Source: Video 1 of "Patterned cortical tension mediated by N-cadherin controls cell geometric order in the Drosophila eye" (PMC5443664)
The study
The authors ask how cadherin adhesion molecules and Myosin-II contractility shape cells in the Drosophila pupal retina. The retina is a lattice of units called ommatidia. Each includes four cone cells embedded in two primary pigment cells, along with other cells shared with neighbouring ommatidia. Cone cells express E-cadherin and N-cadherin; primary pigment cells express only E-cadherin. Laser cuts are made at single cell contacts, and the distance between the two ends of the cut contact is followed over time to estimate tension.

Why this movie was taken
It is an example of a cut at a contact between two cone cells in a wildtype ommatidium. Single greyscale panel; β-catenin::GFP marks the cell contacts (adherens junctions). One frame per second; the printed clock runs from -00:00:02 to 00:00:27, with the cut at 00:00:00. Scale bar 5 µm. The caption does not say which of the cone cell contacts is cut.

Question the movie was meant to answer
What happens to the targeted contact and the cells around it after the laser cut, and how quickly?

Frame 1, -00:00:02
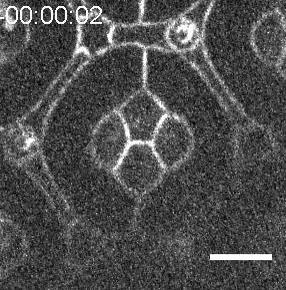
This is one ommatidium of the pupal retina, an epithelial unit whose cells hold each other in shape through adherens junctions. Four cone cells sit at the centre: the polar and equatorial cells meet along a short central contact that keeps the anterior and posterior cells apart. Two large primary pigment cells wrap the quartet and meet each other at its two poles, and narrow lattice cells and bristle groups border the unit.

β-catenin binds the tails of both E- and N-cadherin, so its GFP reports cadherin complexes without telling the two apart. The signal is stronger on most cone–cone contacts than on the rounded cone–pigment borders, as expected if cone cells pool both cadherins where they touch. The dimmer junctions toward one pole probably lie out of focus.

Each contact's length reflects a balance: adhesion tends to extend it, while cortical actomyosin, not labelled here, tends to shorten it. The cut will test the net tension on one cone–cone contact, since a loaded junction should let its ends spring apart at a speed set by tension and by viscous drag.

Two seconds before the cut, all the cone–cone contacts are continuous and the quartet is intact. A still shape cannot reveal how much tension each contact carries.

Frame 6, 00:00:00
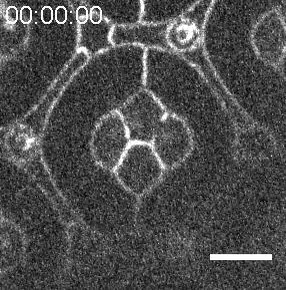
The laser has severed one cone–cone contact, between one of the two cells sharing the central contact and the anterior or posterior cone cell beside it. β-catenin falls to the level of the cytoplasm along the middle of the contact, leaving a bright stub where it meets the pigment cell and a short remnant at the central vertex. Bleaching alone could also erase the signal, so movement of the contact's ends is the real test of a mechanical cut.

That movement has begun. In this first frame the two end vertices are already nearly 0.1 µm farther apart, about 3% of a contact some 2.7 µm long, while the matching uncut contact on the other side of the same cell keeps its length. The central contact also tilts by about three degrees as its end at the cut shifts away from the gap, as expected when a three-way vertex loses one of its pulls. The severed junction therefore probably carried some tension, though a recoil this small suggests it was low, or that drag is high. The outer stub is no brighter than that end of the contact was before the cut, so it is probably spared junction rather than junction that contracted. The other cone–cone contacts remain continuous, so damage is local.

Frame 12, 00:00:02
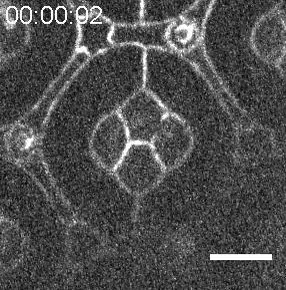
The cut ends recoil only a little in these two seconds, so stored tension is being released gently. The end vertices are now about 0.1 µm farther apart than before the cut, while the matching uncut contact changes by no more than about 0.03 µm. At the outer vertex, the two cone cells' borders with the pigment cell met in a notch, and that notch is now clearly shallower. Losing the inward pull of the cut contact would let tension along the cone–pigment borders straighten them this way, which bleaching alone would not explain.

The inner vertex takes a similar share of the movement, roughly 0.05 µm at each end. The central contact keeps a slight tilt, its end at the cut displaced away from the gap, so that tilt is a response to lost load rather than a momentary distortion. Its two intact cone–cone contacts probably limit how far this vertex can go.

The gap has not refilled with β-catenin, and the other contacts remain continuous, so the quartet keeps its arrangement.

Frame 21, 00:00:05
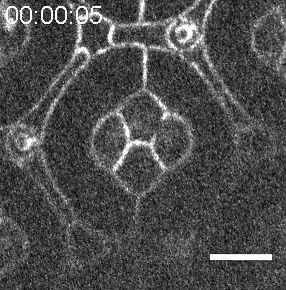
The cut contact goes on opening, slowly. Over these three seconds its end vertices move from about 0.1 to about 0.15 µm beyond their starting separation, a rate near 0.02 µm per second, while the matching uncut contact does not lengthen. Each step is close to the flicker between frames, but both ends keep moving away from the gap. A heavily loaded junction would normally spring apart faster than this, so this one probably carried little net tension, or strong drag and the attached neighbours slow its release.

The outer stub does not brighten, so nothing shows the junction remnant drawing in and crowding its cadherin complexes. At the inner vertex, a short spur of β-catenin points along the old contact line. It varies from second to second, as a surviving remnant near the noise would.

Most of the gap stays empty of β-catenin, so the junction shows no sign of re-forming, while the intact cone–cone contacts keep the quartet's arrangement.

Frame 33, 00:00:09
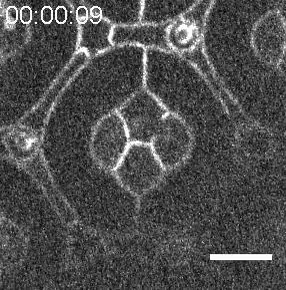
The cut contact has not come to rest: it is creeping open more slowly. Between 6 and 9 s its end vertices average nearly 0.2 µm beyond their starting separation, slightly more than in the seconds before, so the rate has dropped to roughly 0.01 µm per second. Single steps are lost in flicker of about 0.03 µm, but the matching uncut contact shows no such drift. Both ends share the movement, with the outer vertex moving toward the pigment cell and the inner vertex away from the gap. Slow viscous relaxation of the surrounding junctions after losing one pull could look like this.

The short spur at the inner vertex persists through 8 s and then dims, without lengthening toward the outer stub. It is therefore more likely a surviving remnant of the old junction than newly returning cadherin complexes.

β-catenin has not refilled the gap. The intact cone–cone contacts remain continuous and the quartet keeps its arrangement, so neighbouring adhesion probably bears whatever load the severed junction carried.

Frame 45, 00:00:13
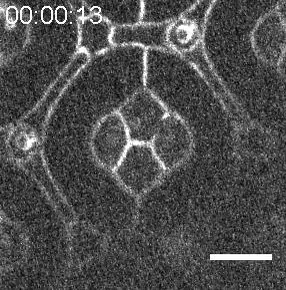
The severed contact continues to open slowly, its end vertices averaging just over 0.2 µm beyond their starting separation from 10 to 13 s. The gain over the previous few seconds, about 0.04 µm, is no larger than the flicker of a single frame, but it extends the same outward trend and the uncut contact opposite shows none. The small early recoil was therefore the start of a longer, slower relaxation. Where the cone cells meet the pigment cell, the notch has opened to less than half its original angle, consistent with the outer vertex moving outward.

The inner spur is clear again at 12 and 13 s, so its dimming at 9 s was probably flicker rather than loss. It still follows the old contact line and ends well short of the outer stub. Cadherin complexes thus survive at both ends, perhaps anchored at the vertices or simply spared by the laser, while the middle stays at cytoplasmic signal. Thirteen seconds is probably too short to rebuild a junction.

The intact contacts still hold the quartet's arrangement.

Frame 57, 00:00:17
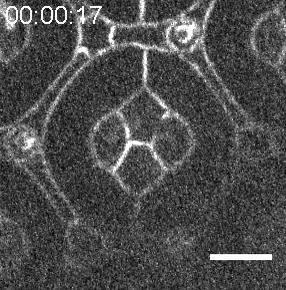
The severed contact is still relaxing: from 14 to 17 s its end vertices average about 0.25 µm beyond their starting separation, against just over 0.2 µm in the preceding seconds. The cone cells are not being drawn back together. Creep this slow means that the leftover imbalance of force is small or strongly resisted by the neighbouring cells, but it has not vanished.

The central contact now slopes by about seven degrees, against one or two before the cut, as its end at the severed junction is displaced away from the gap. The tilt was already present at the cut and has grown since, so it records the vertex losing a pull rather than random flicker.

The outer stub and the fainter inner spur both persist along the old contact line without growing toward each other, so β-catenin still shows no sign of the junction rebuilding. The intact contacts preserve the quartet, and the uncut contact opposite keeps its length.

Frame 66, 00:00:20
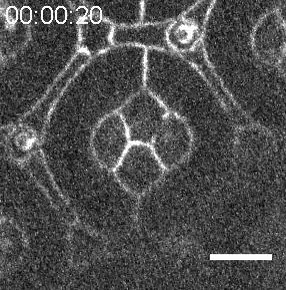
The severed contact opens a little further from 17 to 20 s, its end vertices reaching about 0.3 µm beyond their starting separation, or about a tenth of the contact's original length. The bright outer stub and the short inner spur, clear again at 20 s, still face each other across a gap without β-catenin above the cytoplasm, and neither is advancing to rebuild the contact.

The two cone cells flanking the cut show no sign of collapse or swelling, but their borders with the pigment cell beside the outer vertex have moved outward by about 0.1 µm. The matching borders on the uncut side have moved less than about 0.05 µm. The quartet therefore responds locally, where the lost pull had held the pigment border in. The laser probably disrupted the junction and its cortex without rupturing either cell, although β-catenin cannot show whether their membranes still touch across the gap.

Other borders fluctuate slightly in clarity without a lasting trend.

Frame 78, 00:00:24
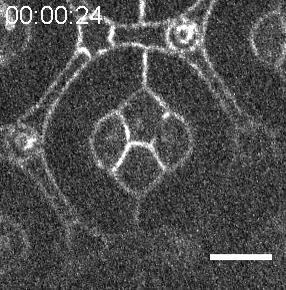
The severed contact barely changes from 20 to 24 s, staying about 0.3 µm or slightly more beyond its starting separation. Any gain over these four seconds is within the flicker between frames, so this interval alone cannot tell slow creep from a pause. The flanking cone cells are not drawing the gap closed. The inner spur leans toward the outer stub at 24 s, but its angle and brightness vary from second to second without lasting growth, so this is not junction repair.

The intact cone–cone contacts of the flanking cells keep their curvature within flicker, which gives no sign of tension being redistributed through the quartet beyond the sloping central contact.

In other epithelia, recovery of bleached cadherin complexes is highly variable from one contact to another (amnioserosa, PMC3817131), so the dark gap cannot by itself show that the junction is broken; bleaching could leave it too. The progressive separation of the vertices is the evidence for a mechanical cut, and its slowness suggests low net tension or high drag.

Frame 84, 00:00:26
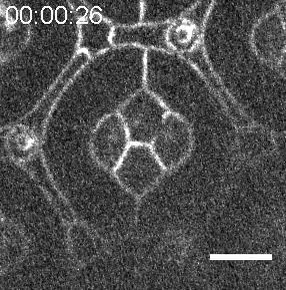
The severed contact keeps opening by small amounts: by 26 s its end vertices stand about 0.35 µm beyond their starting separation, and the quartet keeps its arrangement. The inner spur fades at 25 s and returns at 26 s, so it is still not growing across the gap.

The outer stub, a compact spot at 25 s, is by 26 s a small hook continuous with the cone–pigment border. Its shape has changed from frame to frame throughout without the stub growing brighter, so flicker or a slight focus change probably explains this rather than contraction of the remnant.

A small step at the cut followed by more than 20 s of slow separation fits a contact under modest net tension, released against drag from the cells around it. One guess is that strong adhesion between cone cells, through E- and N-cadherin together, offsets much of the actomyosin pull, or that little Myosin-II acts there. With neither cadherins nor myosin separately labelled, and no other contact cut here, this movie cannot distinguish these or separate low tension from high drag.

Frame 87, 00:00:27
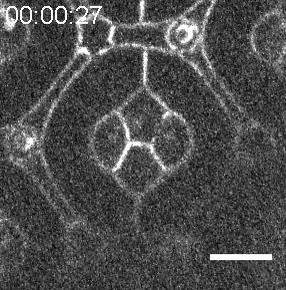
The severed contact ends the movie still slightly wider than a few seconds earlier, with its end vertices about 0.35–0.4 µm beyond their starting separation and no clear plateau. The outer stub keeps its short hook and the inner spur still points toward it, with no continuous β-catenin line between them, so there is no sign of the junction rebuilding by 27 s. The middle of the gap has the same signal as the cytoplasm, while the uncut contact opposite has kept its β-catenin and its length.

The cone cells thus made a small local adjustment that began at the cut and continued slowly throughout, with the outer vertex moving about 0.2 µm toward the pigment cell and the inner vertex about 0.15 µm away from the gap. Their remaining contacts kept the quartet's arrangement. Low net tension is the simplest reading, but slow movement could equally reflect high drag. Telling these apart would need many cuts at finer time resolution, and comparison with other contacts or cadherin and Myosin-II mutants to explain it.

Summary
Four cone cells adhere through cadherin junctions inside two primary pigment cells. Contact lengths reflect adhesion, which tends to extend contacts, against unlabelled actomyosin, which tends to shorten them. At -2 s all cone–cone contacts are continuous. At 0 s the laser removes β-catenin from the middle of one contact, about 2.7 µm long, between a cone cell sharing the central contact and its anterior or posterior neighbour. Its end vertices are already nearly 0.1 µm farther apart in that frame. They then separate slowly, by about 0.2 µm at 6–9 s, 0.3 µm at 20 s and 0.35–0.4 µm at 27 s, while the matching uncut contact changes by only a few hundredths of a micrometre. The outer vertex moves about 0.2 µm toward the pigment cell and its notch flattens; the inner vertex moves about 0.15 µm the other way, tilting the central contact from one or two degrees to about nine. Stubs persist at both ends, no continuous junction returns by 27 s, and the quartet keeps its arrangement without either flanking cell collapsing.

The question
The targeted contact loses β-catenin along its middle immediately, and its ends recoil by about 13–15% of its length in 27 s: a small step within the first second, about 0.02 µm per second over the next few seconds, then about 0.01 µm per second without a clear plateau (compare -2, 2, 9, 20 and 27 s). The response is local: cone–pigment borders beside the cut shift outward, other contacts stay intact, and the gap does not refill. The movie answers what happens and how fast for one cut, though one frame per second cannot resolve the initial recoil. Initial recoil speed is commonly taken as a proxy for tension (PMC10366990, PMC6258672), so a weak recoil suggests low net tension; high drag or incomplete cutting remain possible. One wildtype cut cannot separate cadherin from Myosin-II contributions.

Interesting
1. The recoil is a small step followed by steady creep (0–27 s) rather than a quick spring to rest. Passive viscous relaxation of neighbouring junctions is likely, but an active pull by surrounding cells is possible. The creep itself is well supported, since both ends move and the uncut contact does not; its cause is a guess. Test with longer, faster recordings of many cuts, with bleach-only controls and Myosin-II inhibition. In the study's single N-cadherin mosaic example (E-cadherin::GFP), the cut contact opened roughly twice as far over the same time, but two cuts with different labels cannot establish a difference.

2. β-catenin persists as stubs at both ends (5–27 s), which move apart with their vertices. Vertices may anchor cadherin complexes, or the laser may simply have spared the ends; the outer end was already bright before the cut. Persistence is clear; the anchoring explanation is a guess. Test with FRAP at vertices and mid-contact, and a membrane marker to show whether the cells still touch.

3. One of the cone cells flanking the cut carries about twice as much β-catenin on its border with one pigment cell as on its border with the other, before and after the cut. The cone cell at the opposite pole does not share this bias, so a difference between whole pigment cells is unlikely; local junction differences or tissue tilt could explain it. Confidence in a biological cause is low. Test with z-stacks and E-cadherin quantification across many ommatidia.

